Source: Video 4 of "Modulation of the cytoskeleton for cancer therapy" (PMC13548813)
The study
The author grows tumour cells from patients as 3D organoids in Matrigel, labels the growing ends of microtubules, and uses computer vision to measure microtubule dynamics, with the aim of testing drug response in patient cells.

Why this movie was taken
It belongs to the early work on labelling and imaging living organoids. The text cites it for organoids imaged 80 h after lentiviral transduction. The marker is most likely EB1ΔC-2xEGFP, a truncated EB1 that binds growing microtubule plus ends, where it can form small bright spots called comets. Labelling was tuned so that only some cells (20-30%) carry it. No drug treatment is mentioned. Single greyscale panel, spinning disk confocal, 60× water objective. The methods give one image every 0.5 s for about a minute; this file has 83 frames, so its exact timing is unsure. No clock or scale bar is visible. The movie has no caption; the match rests on file number and text, and the tumour type is not stated (possibly prostate).

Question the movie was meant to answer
Can labelled microtubule ends be seen and followed in living organoid cells at this time after transduction, and how do they behave?

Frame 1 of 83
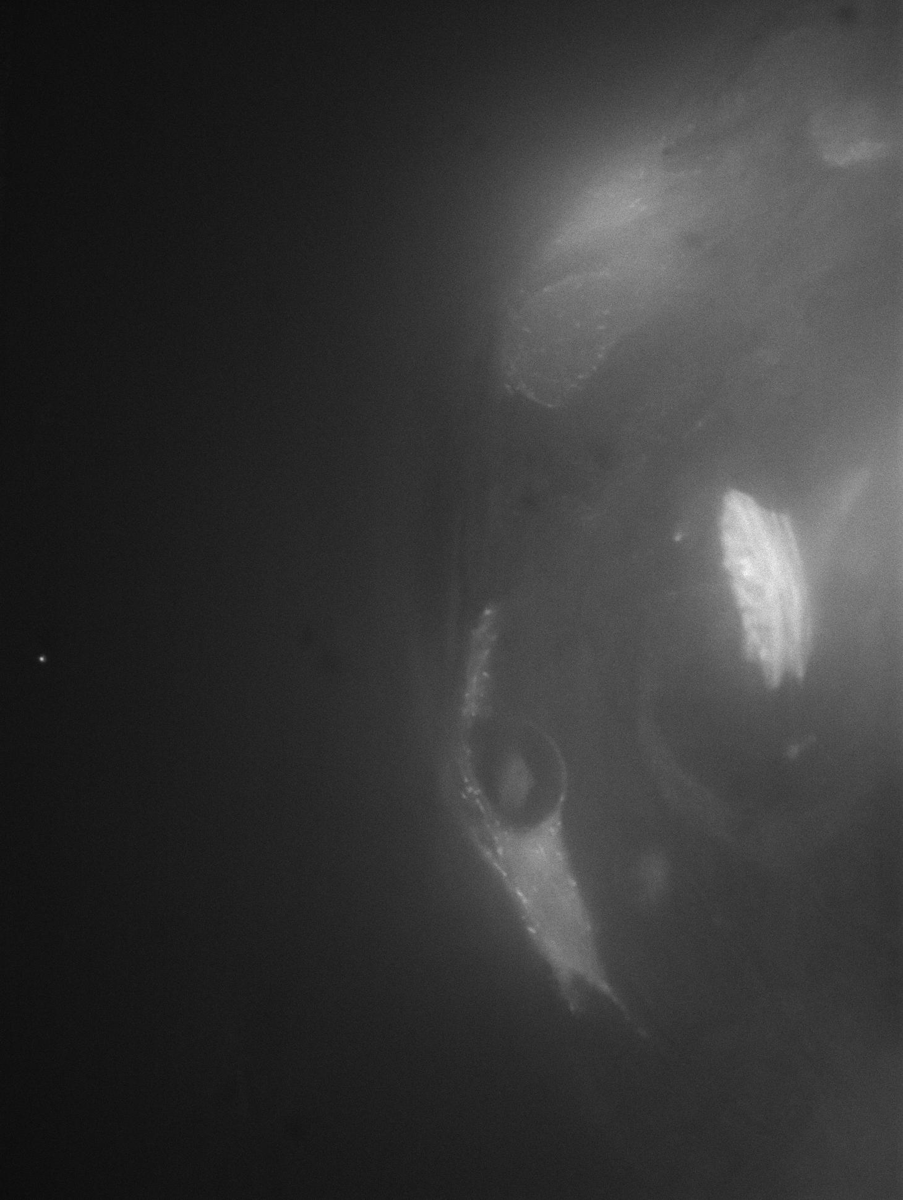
Tumour cells from a patient are growing as a 3D organoid in Matrigel, and in a minority of them the microtubule ends have been made visible. Microtubules grow by adding GTP-tubulin at their plus ends. EB1 recognises the young lattice there and leaves as it matures, so a growing end normally carries a short comet that fades when growth stops. The marker, most likely EB1ΔC-2xEGFP, keeps the microtubule-binding part but lacks the tail that recruits many partner proteins. The movie asks whether these ends can be followed in living cells within the organoid.

About 80 h after transduction, expression is patchy, as intended. An elongated cell at the organoid's edge tapers into thin processes and carries bright puncta, densest along its outward-facing side. Its round dark compartment is probably the nucleus, which would exclude the large fusion protein, with a nucleolus as the paler body inside; a vacuole remains possible. A dimmer cell further along the edge shows fine dots across its body and rim, the size expected of comets. A deeper, very bright, streaked cell may contain enough marker to coat whole microtubule bundles. Haze comes from labelled cells out of focus. One frame cannot show growth: puncta must move directionally to count as comets, rather than vesicles or aggregates.

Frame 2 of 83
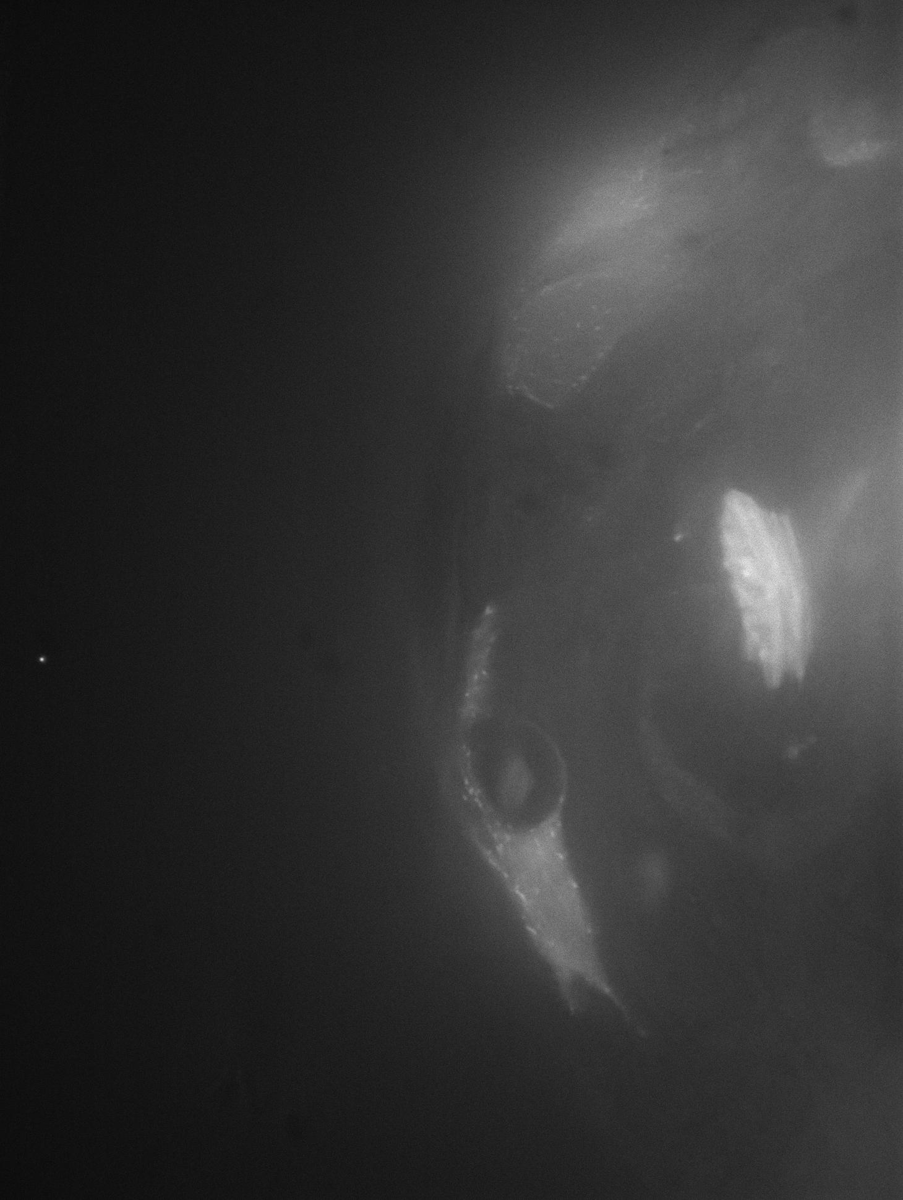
The microtubule array keeps most of its labelled ends from the first image to the second, which is what growing ends should do over so short a step. In the dimmer cell at the organoid's edge, about seven in ten of the brighter dots reappear within a dot's width of where they were, and in the elongated cell more than eight in ten do. The bright streak on the dimmer cell's lower rim stays in place too. A few dots are new or gone, as expected if some ends start growing, stop or leave the focal plane.

In HT-1080 tumour cells, EB3-marked ends move about 0.2–0.3 µm/s and carry comets a little over 1 µm long (PMC8606533), so at 0.5 s per image each would shift by only a fraction of its length. One step can match dots but cannot show a direction. The very bright, streaked cell keeps the same pattern, which fits marker spread along stable bundles, though this interval is too short to demonstrate stability.

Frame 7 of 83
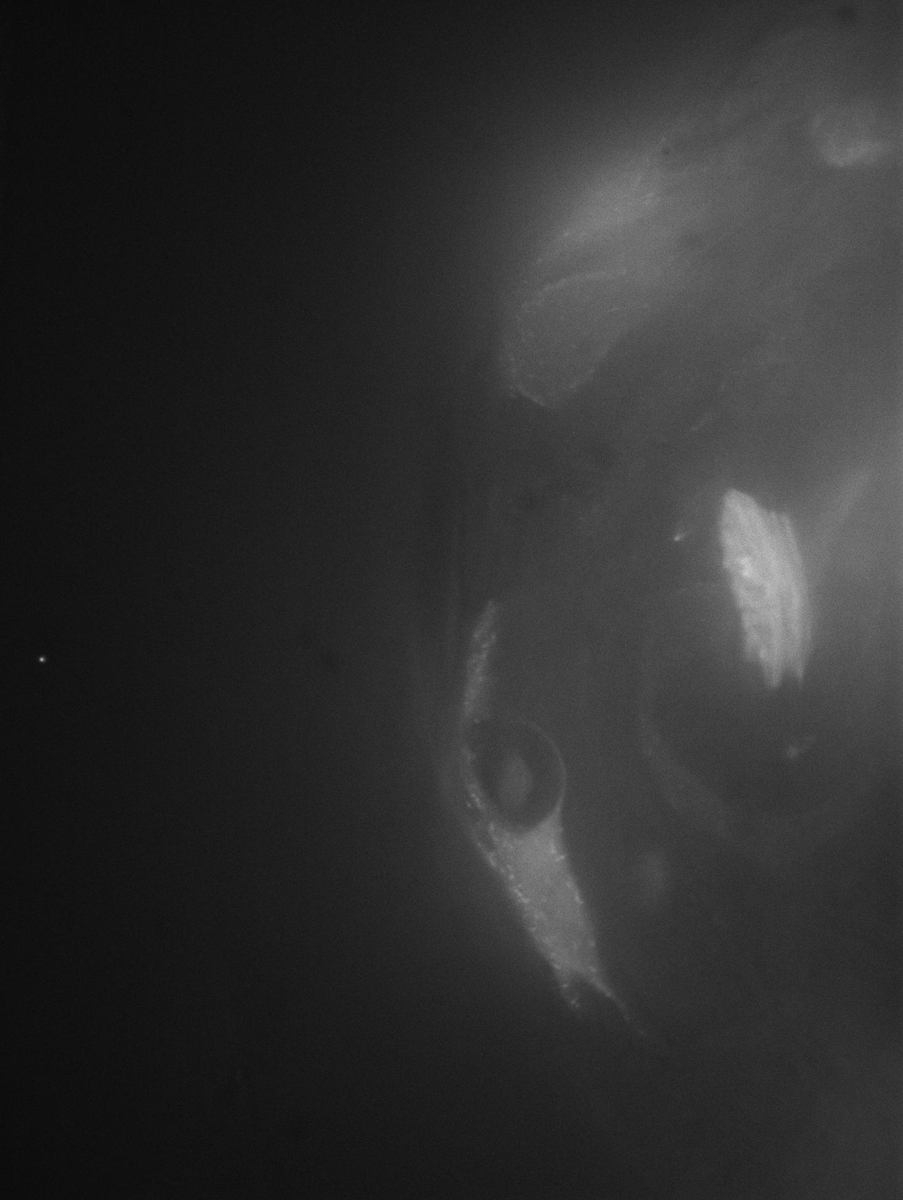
Microtubule plus ends in the elongated cell are growing lengthwise, because some labelled dots can now be followed from image to image. On the flank facing into the organoid, two bright dots advance step by step along the edge toward the lower process while the edge itself stays put. Steady travel along the cell is what comets at growing ends do; vesicles carried on microtubules could look similar, but many brief dots moving this way favour comets. On the outward flank other dots creep in either direction, so microtubules of opposite polarity probably lie side by side there. The bright spot at the tip of the upper process fades out.

In the dimmer cell, the distinct dots across the body give way to fainter ones and the rim stays dotted, so ends there are replaced or leave the focal plane. The whole field loses about 15% of its brightness, which is bleaching: the puncta keep their contrast and a speck outside the organoid stays sharp, so neither focus loss nor an arrest of growth is needed. The streaked cell keeps its bundle pattern.

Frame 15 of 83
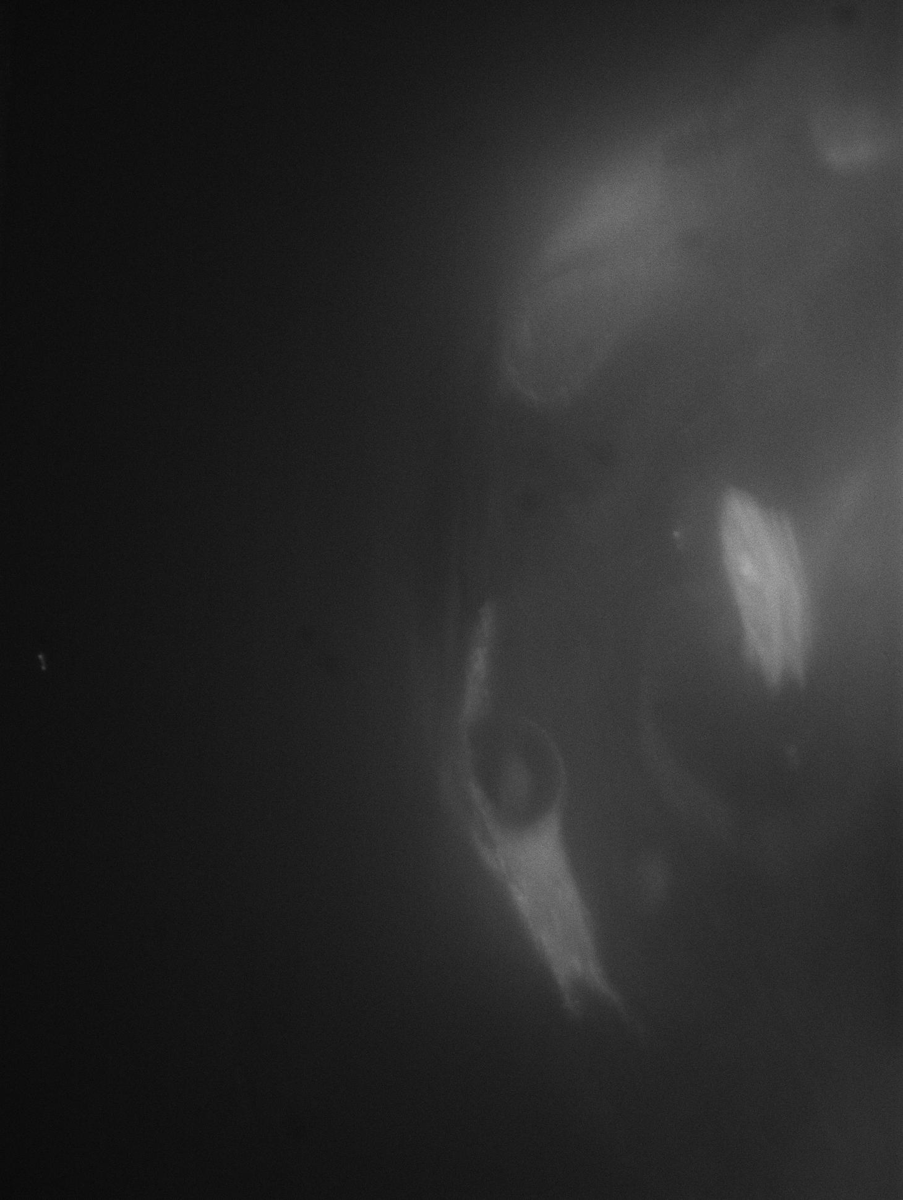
Microtubule growth continues in both edge cells. In the elongated cell, the two comets on the inward-facing flank keep advancing toward the lower process, and others run down the outward flank and into the stubby and thin processes, while some on the outward flank move the opposite way. Over these images a tracked end typically advances about 2% of the dark compartment's diameter per image. If that compartment is a nucleus about 10 µm across and images are 0.5 s apart, this is roughly 0.4 µm/s, within the range reported for comets in HT-1080 cells, 0.33 ± 0.17 µm/s (PMC8606533). In the dimmer cell, dots multiply along the outward margin around frames 11–14, and some run along the rim.

Between frames 14 and 15 the puncta blur away in both cells at once. The streaked cell loses its fine texture, and an isolated speck outside the organoid blurs too, so this is a focal shift or jolt rather than simultaneous microtubule arrest. The elongated cell keeps its shape and dark compartment, and the streaked cell its coarse bundles, with no sign of retraction or collapse.

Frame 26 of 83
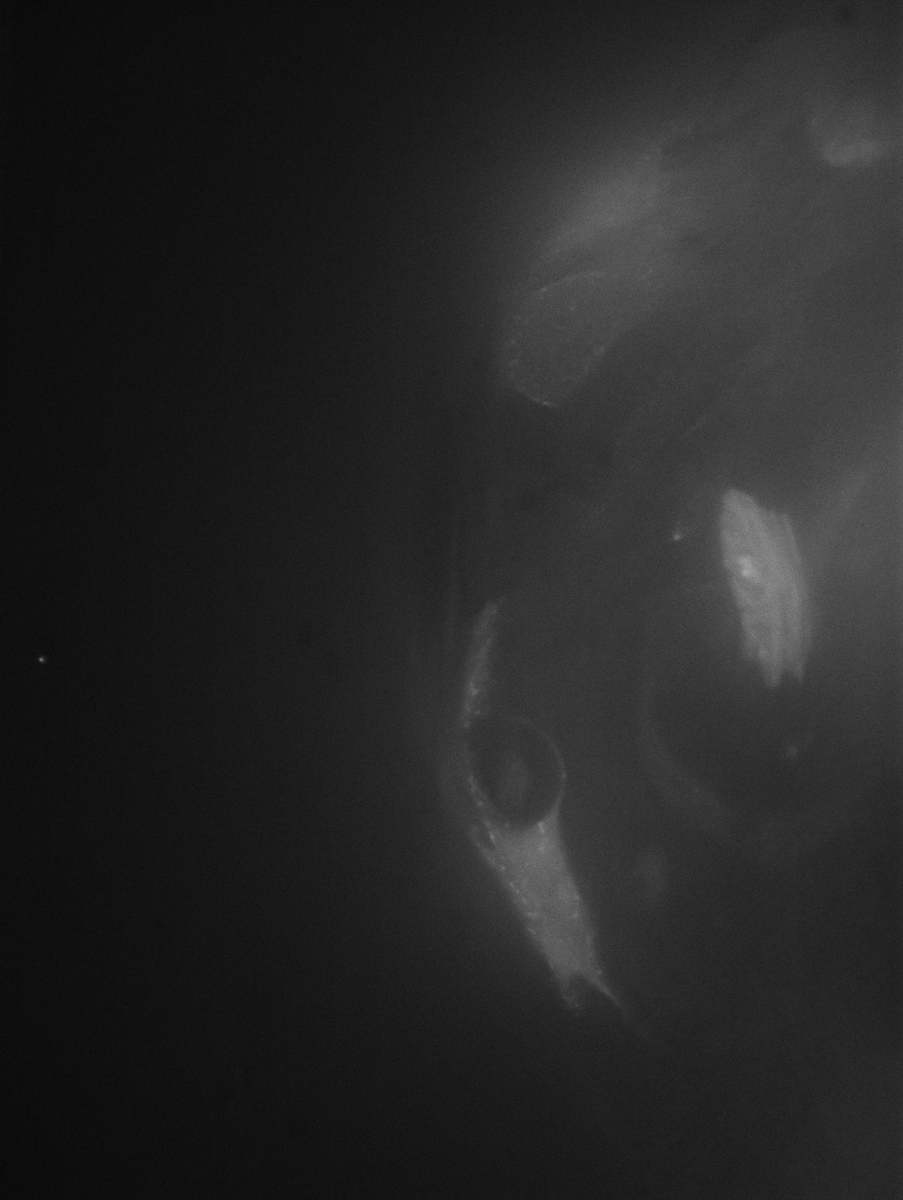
Microtubule plus ends in both edge cells keep growing after the blur. The puncta are sharp again in the very next image, far too fast for a whole array to stop and regrow, which confirms a momentary loss of focus. In the elongated cell, ends on the inward-facing flank again travel toward the lower process. On the outward flank some run toward the process and others toward the dark compartment, so this flank probably holds microtubules of both polarities. In the dimmer cell, dots glide along the margins and through the body while its outline holds, so growing ends follow the cell's edge as well as approach it.

The streaked cell contrasts with this: its bundles and one bright, two-lobed body persist, and nothing in it travels detectably. That suits marker on longer-lived microtubules; the body could be a centrosome pair, an aggregate or vesicles. Slow overall dimming, without loss of the puncta's contrast, is probably bleaching.

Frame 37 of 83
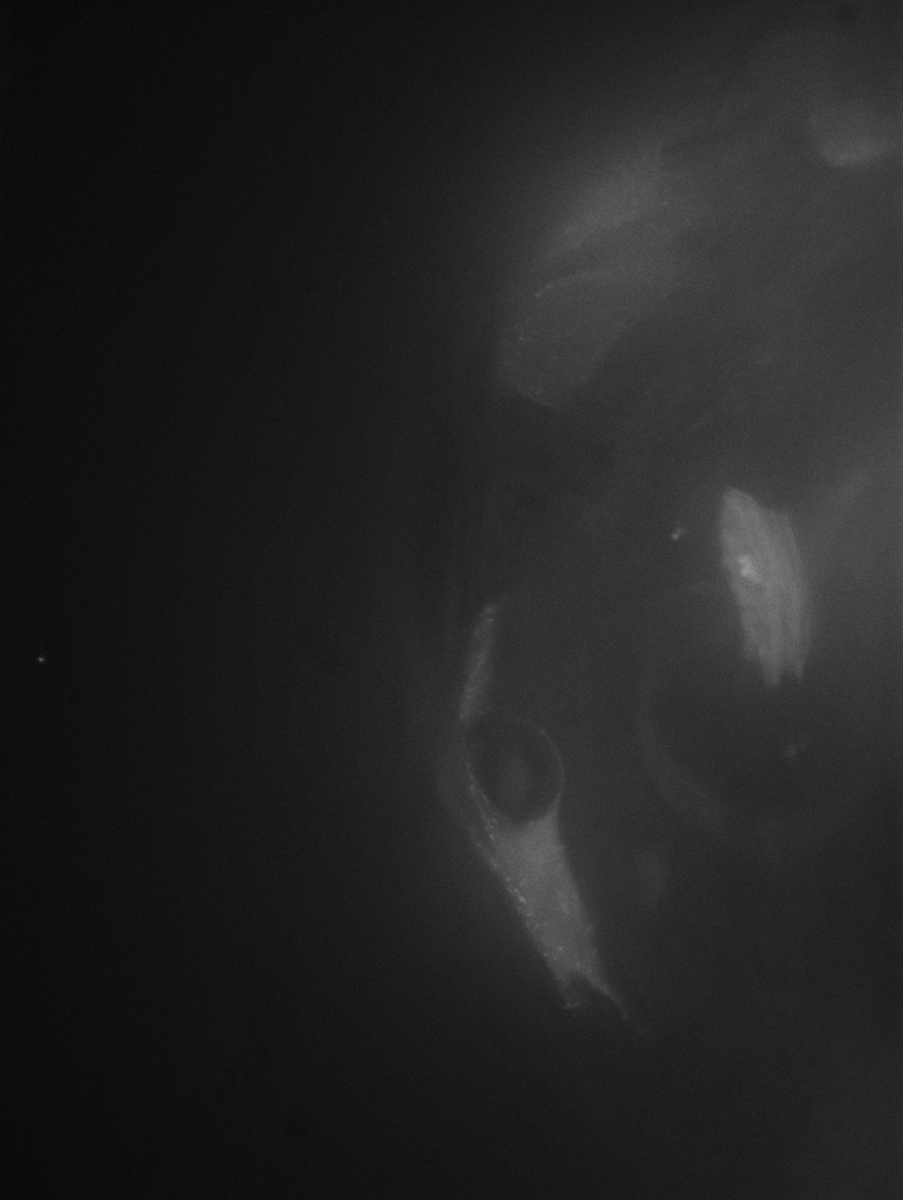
Microtubule growth continues in the elongated cell and reaches into its thin lower process, where one comet advances from the base toward the tip between about frames 25 and 37. Ends growing out into a process are expected if its microtubules point their plus ends outward. By frame 37 many fine dots line the outward side below and beside the dark compartment, in rows along the cell's length. Dots in these rows move in both directions, so the array there is lengthwise but of mixed polarity. On the thin rim of the dark compartment a comet appears near its upper end and starts around the curve, so microtubules probably wrap this compartment.

The dimmer cell carries some of its clearest dots around frames 29–34, at the rim and in the body. They then become fewer and softer, although the lower rim and several interior dots persist at frame 37. The outline softens as well, so a small change in focal depth is more likely than a real slowing.

The streaked cell keeps its bundles and bright, two-lobed body, which still fits longer-lived microtubules.

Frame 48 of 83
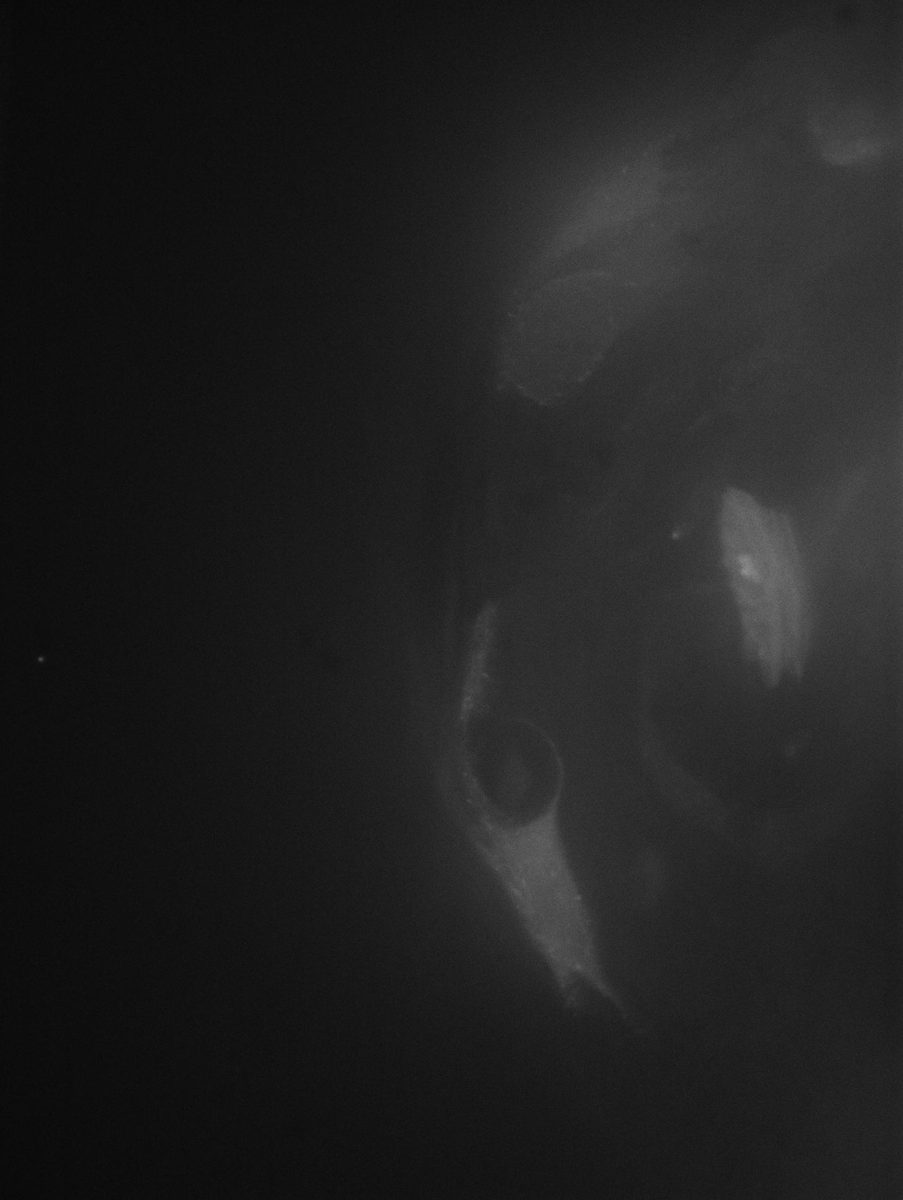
Growing microtubule ends now show their direction most clearly on the rim of the elongated cell's dark compartment. One comet travels around the rim from its upper end, while a second, on the inward-facing side, moves up to meet it, and the gap between them narrows through frame 48. Two ends approaching each other along the same thin layer of cytoplasm mean that microtubules of opposite polarity share it. Each can be followed for several images while the rim itself hardly moves, which vesicle flicker or noise would not produce. Comets move both ways along the outward side. The row in the lower body thins somewhat toward frame 48, through turnover or a slight change of depth.

The dimmer cell keeps its dots throughout, and from about frame 42 they line its lower and inner margins more clearly. Some travel along the margin, so these ends are growing along the cell's edge rather than straight into it.

The streaked cell's bundles and bright body persist, and no cell retracts or rounds up.

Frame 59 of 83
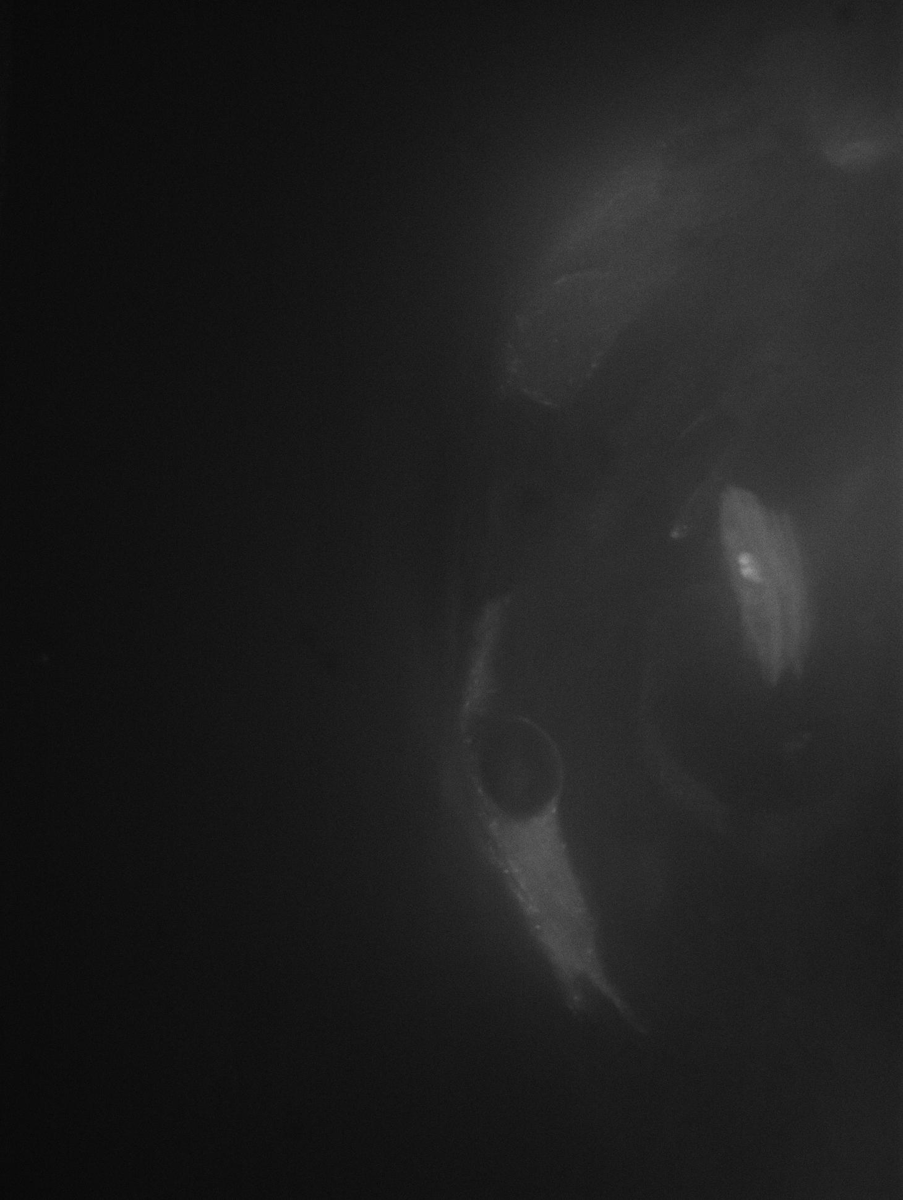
The plane of view has probably moved to a different depth in the organoid, and microtubule plus ends are still growing there. Between about frames 54 and 59 the speck outside the organoid fades to a trace, the paler body in the elongated cell's dark compartment loses about half its remaining contrast, and that compartment's outline shifts by roughly 5% of its diameter. The cell's lower process sharpens into a longer, thin tip meanwhile, so it came into focus rather than grew. The two comets on the compartment's rim meet and fade by about frame 54, and another then runs down the rim's inward side toward the lower body. On the outward side below the compartment, comets advance toward the lower process alongside others going the other way, which fits a lengthwise array of mixed polarity. In the dimmer cell, a bright dot climbs the inward-facing margin, so ends there still move along the edge.

The streaked cell keeps its bundles, and the two lobes of its bright body become sharply separate. A centrosome pair would be one explanation; clustered marker aggregates or vesicles are equally possible. Their separation is not evidence of division, because both lobes were already present and sharpen as the focus changes.

